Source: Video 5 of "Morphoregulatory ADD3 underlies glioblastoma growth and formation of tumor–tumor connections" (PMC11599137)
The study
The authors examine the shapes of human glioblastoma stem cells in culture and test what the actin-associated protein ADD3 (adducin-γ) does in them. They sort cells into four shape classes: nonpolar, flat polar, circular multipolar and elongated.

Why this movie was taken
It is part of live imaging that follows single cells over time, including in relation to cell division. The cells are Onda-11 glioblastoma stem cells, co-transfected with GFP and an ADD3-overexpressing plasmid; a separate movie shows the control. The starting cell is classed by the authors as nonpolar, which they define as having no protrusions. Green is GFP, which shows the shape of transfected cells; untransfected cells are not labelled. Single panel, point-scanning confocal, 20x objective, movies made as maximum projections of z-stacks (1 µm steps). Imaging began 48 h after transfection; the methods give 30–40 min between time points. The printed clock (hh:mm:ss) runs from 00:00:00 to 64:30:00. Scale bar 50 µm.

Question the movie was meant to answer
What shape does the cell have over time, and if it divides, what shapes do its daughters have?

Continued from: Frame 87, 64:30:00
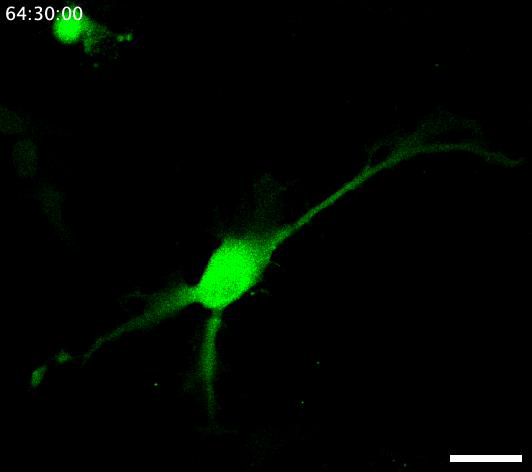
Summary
A glioblastoma stem cell's shape reflects competition between protrusion, contraction and adhesion; ADD3 may tune this by capping actin and linking it to spectrin, but neither is visible here. The flattened starting cell (00:00), classed as nonpolar, became a spindle by 10:30 and multipolar by 18:45, all before division. It rounded up, probably for mitosis, by 26:15 and showed two lobes at 27:45. By 28:30 they formed one mass with no visible boundary, which respread partly along old anchors. From 34:30 the mass elongated. A compact cell, possibly the second daughter, was visible beside it at 39:45 and gone at 40:30. The remaining cell chose one front branch, withdrew its rival by 45:00, moved that way until about 49:30, then spread in place to 56:15. After a short return that stalled, it reversed from about 60:00, moving its body into the rear fork by 64:30 while the old front's far tip stayed attached; at 66:45 it was still multipolar and undivided. Persistent anchors probably let contraction and cytoplasmic flow shuttle the body between arms.

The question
Partly. The cell did not stay nonpolar: it had distinct processes by 10:30 and was multipolar by 18:45, hours before rounding (26:15). Cleavage is visible at 27:45, but saturated GFP and overlap hide any boundary afterwards. One product is clear: it is long and branched at 42:45 and 56:15, spanning over 300 µm, and at 64:30 has three major arms, one of them branched. I would call it elongated or multipolar, not nonpolar. The other daughter's shape is unresolved: the compact cell at 39:45 had protrusions but appears in only one frame, and a binucleate outcome remains possible. In the study's nonpolar control movie, division gave two separate, compact daughters with short processes, each about 40–50 µm long, so the great length of this product is the clearest contrast. One cell per condition cannot prove that ADD3 causes it.

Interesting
1. The tip of the longest process separated between 22:30 and 24:00, just before rounding, and this fragment persisted as a compact, GFP-filled body to the last frame, about 40 hours. After division a new arm reached it by 41:15, drew back by 52:30 leaving at most a faint thread, and joined it in outline at 62:15. Fragments or adhesion tracks might guide regrowth, or the fragment might refuse to die because it is intermittently reconnected. Persistence and repeated contact are seen; guidance and fusion are guesses. Photobleaching across the contact would test fusion, and ablating the fragment would test guidance.

2. The body reversed repeatedly while far tips held, and GFP filled the shaft ahead of the 60:45–61:30 surge. Retained anchors may permit reversal without building a new front. I am confident of the sequence, less so of the cause. Myosin and paxillin reporters, with laser cutting of one arm, would test it.

3. The two lobes at 27:45 merged in outline, and the possible sister vanished by 40:30. This could mean hidden overlap then loss, or furrow regression with a passing visitor. Daughters in the control movie later overlap into one outline too, so hidden overlap is realistic, but I am unsure which happened here. Nuclear and membrane labels, a death dye and faster z-stacks would decide.

